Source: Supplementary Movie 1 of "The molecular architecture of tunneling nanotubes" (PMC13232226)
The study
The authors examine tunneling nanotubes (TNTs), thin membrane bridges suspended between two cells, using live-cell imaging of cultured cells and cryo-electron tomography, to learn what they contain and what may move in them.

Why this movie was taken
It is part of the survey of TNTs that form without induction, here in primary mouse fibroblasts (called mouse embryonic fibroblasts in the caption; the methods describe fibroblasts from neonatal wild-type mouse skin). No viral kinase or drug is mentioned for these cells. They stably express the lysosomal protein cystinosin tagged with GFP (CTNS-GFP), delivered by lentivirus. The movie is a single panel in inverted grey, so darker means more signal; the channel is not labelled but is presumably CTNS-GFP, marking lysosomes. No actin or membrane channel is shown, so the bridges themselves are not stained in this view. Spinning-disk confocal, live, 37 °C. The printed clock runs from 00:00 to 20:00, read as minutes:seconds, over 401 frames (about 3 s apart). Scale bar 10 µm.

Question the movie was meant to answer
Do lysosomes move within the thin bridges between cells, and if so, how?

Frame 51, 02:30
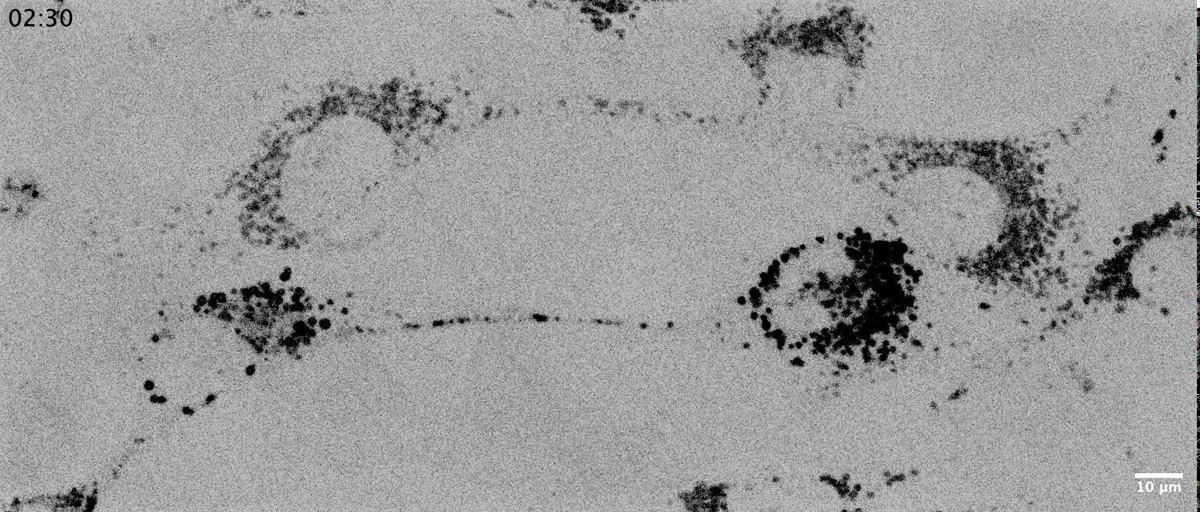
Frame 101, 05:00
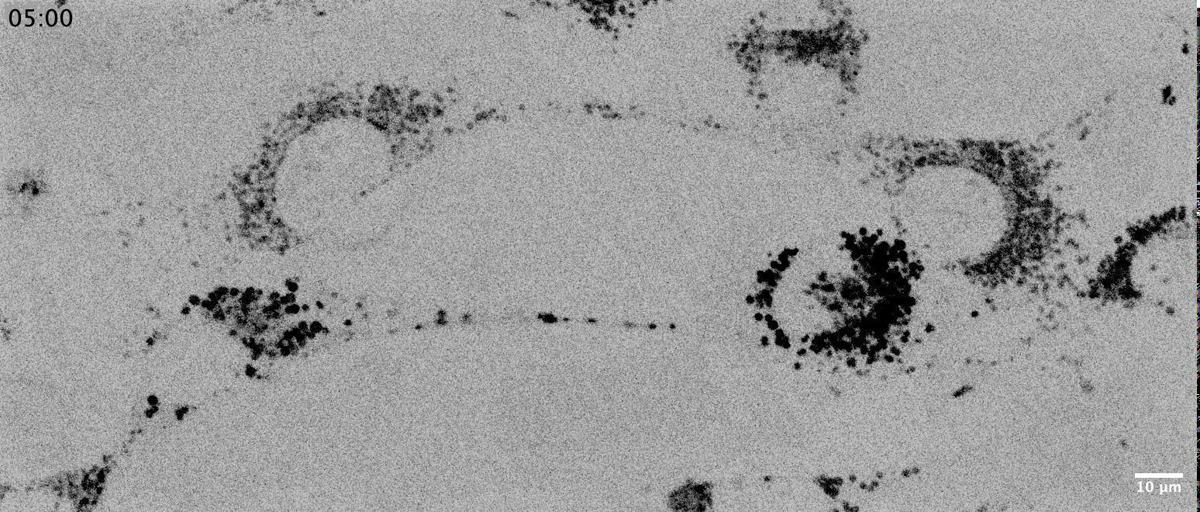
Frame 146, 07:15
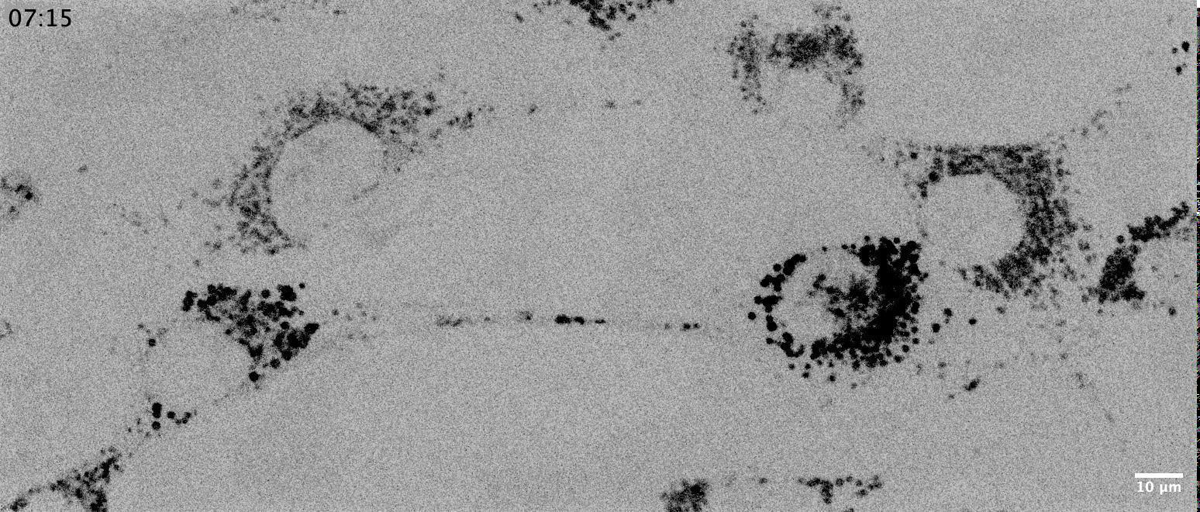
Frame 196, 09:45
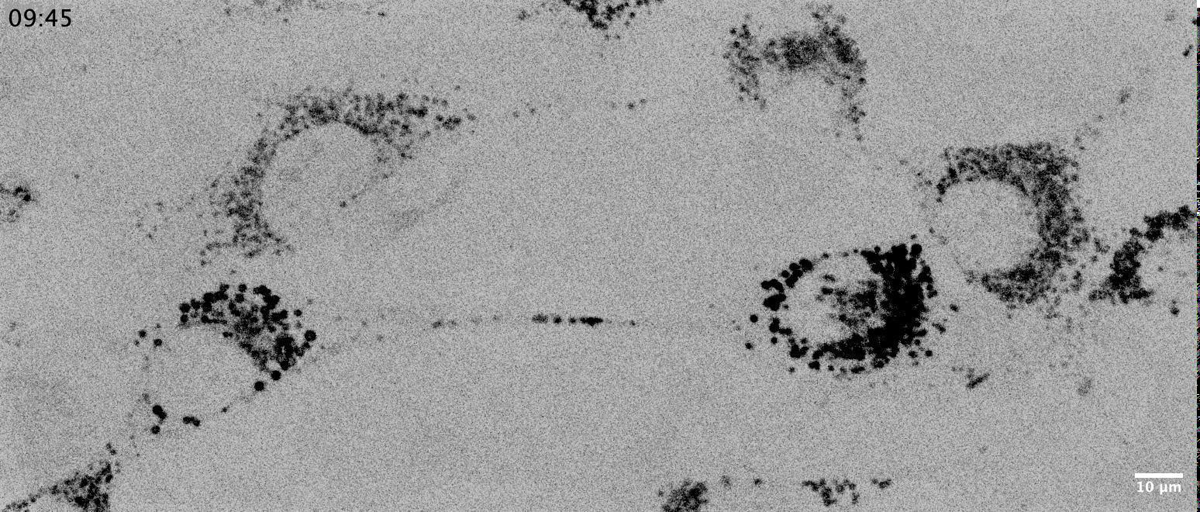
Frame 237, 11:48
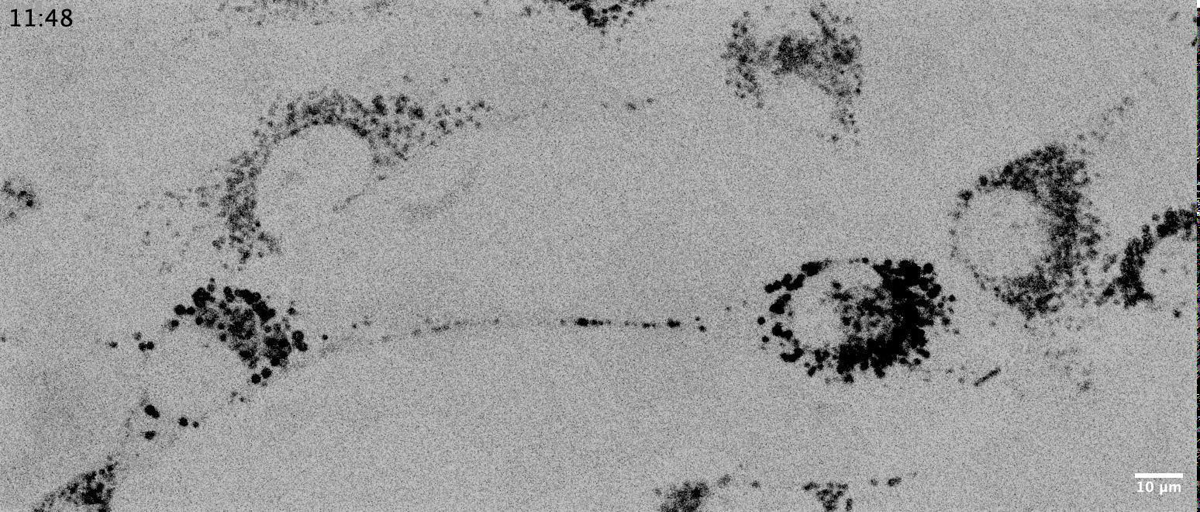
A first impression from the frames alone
Spontaneous snap: one strand recoils while the overlapping row beside it stays put. Seen: lysosomes along the right-hand part of the link jump together toward the right cell, about 14, 9 and 4 µm in successive 3 s steps. The row from the left cell does not recoil, and it had lain about 2 µm beside the end of the lost strand. Inference: a fast, decelerating, shared movement fits elastic release of a tensed process. Failure on one side only suggests the link was two overlapping or adhering processes, each ending blind, rather than one continuous tube. Lysosomes entering both ends of such a paired link would look like a tunneling nanotube in this channel without any cytoplasmic continuity.

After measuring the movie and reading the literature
A stretched cell tail snaps off its neighbour
In one movie, one of two side-by-side cell extensions that looked like a single bridge slid along the other, let go and sprang back about 30 micrometres in 12 seconds, while the lysosomes in the other extension moved by no more than about 1 micrometre.

The upper link in this fibroblast field looks like one string of lysosomes joining two cells. Over several minutes it resolves into two rows, 1.7-2.3 µm apart where they overlap. The upper row belongs to the left cell; the lower runs into the right cell through a process that widens toward its cell body. None of 58 lysosome tracks in the overlap changed rows, although very fast exchange would have escaped the tracking.

The two rows slide apart before anything breaks. Their overlap falls from about 11-12 µm to 3.4 µm by the last 45 s, while the right cell body speeds up from about 0.3 to 0.8 µm/min. Between frames 135 and 139 the lower row lets go: its tip slips 3.8 µm, then moves 14.7, 9.1 and 3-5 µm in successive 3 s steps, about 30 µm in all. In the first step displacement is largest at the tip and fades toward the cell, as in a stretched process shortening. The right cell body then moves at 3.25 µm/min before slowing; the left cell barely changes. Drift and splicing are excluded.

Some measurements go the other way. One lysosome of the upper row moved about 1 µm left and two rose slightly. Shifts of that row were ordinary in two of three windows but borderline in the one nearest the contact, matched in 3 of 56 control steps. A small recoil, or weak coupling between the processes, is therefore not excluded. A neighbouring bright cell also sped up slightly.

The paper's Fig. 1b helps: its actin composite, whose cell shapes resemble late frames, shows the left process continuing to the middle-top cell and nothing from the right cell. A faint line in the movie agrees.

So the observation is real, for one event in one movie, and elastic release of one of two overlapping processes is the best reading. Blind ends, absent continuity, and adhesion between processes rather than to the substrate are untested: no membrane label exists here. The paper's kymograph is of the other, lower link, so nothing here undermines it.

The ordinary explanation is tail release in a migrating fibroblast. Apparent single TNTs made of several tubes with opposed or closed tips are known from cryo-EM, and TNT snapping has been filmed in keratocytes. What is left is one live example of sliding and one-sided release, not mentioned in the source paper. It is a caution for lysosome-only views; the other movies cannot test it.

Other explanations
1. One continuous tube or sheet that tore near x≈620, its left part held by adhesion (about 12%). For: no membrane label; possible left movement of 1 µm or less. Against: the rows slid past each other for minutes and no track of 58 changed row; the left process leads to another cell.
2. A branched or lengthwise-split process (about 5%). For: the rows converge near x≈600. Against: 0 of 58 row crossings, though tracks were linked at no more than 4 px per frame, so fast exchange would be missed.
3. Motor-driven transport (under 2%). Against: shared, graded motion up to about 4.9 µm/s, the strand then empty, the cell body advancing.
4. Drift, refocus or splice (under 1%). Against: neighbouring cells move no more than about 1.2 px and frame differences are normal.

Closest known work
Nearest: PMC6341166 (opened). Same: links seen as one TNT are bundles of tubes whose tips come from opposite cells, some closed, with N-cadherin threads. Differs: nanoscale, neuronal, fixed or frozen. Left as new here: one live case in fibroblasts of two rows sliding apart and one side releasing.
PMC10881163 (opened): fibroblasts abruptly retract a narrow trailing edge, often passively by adhesion release; the ordinary explanation, without a neighbouring process.
PMC13247071 (opened passages): live snapping of keratocyte TNTs; height measured before rupture, no one-sided release reported in the passages read.
PMC9551289 (opened): HEK TNTs are elastic and tensed; cadherin affects stability.
PMC13105407 (opened): review; one TNT by confocal is often a bundle with some closed members, and morphology alone cannot separate TNTs from retraction fibres.

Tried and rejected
First crop cut off most of the link; one script failed. Left-row cross-correlation gave -4 px, so lysosomes were re-tracked (two of four, C540 and D492, too mobile or identity lost) and windows tested against 56 control steps: two windows ordinary (20/56, 9/56), the one nearest the contact borderline (3/56). No left recoil is claimed or fully excluded. My earlier constant overlap of 11-12 µm was wrong: it shrinks to 3.4 µm. The lower-right strand fades and shortens gradually with no step, so it is not a repeat. The exponential fit is not used as proof of elasticity.

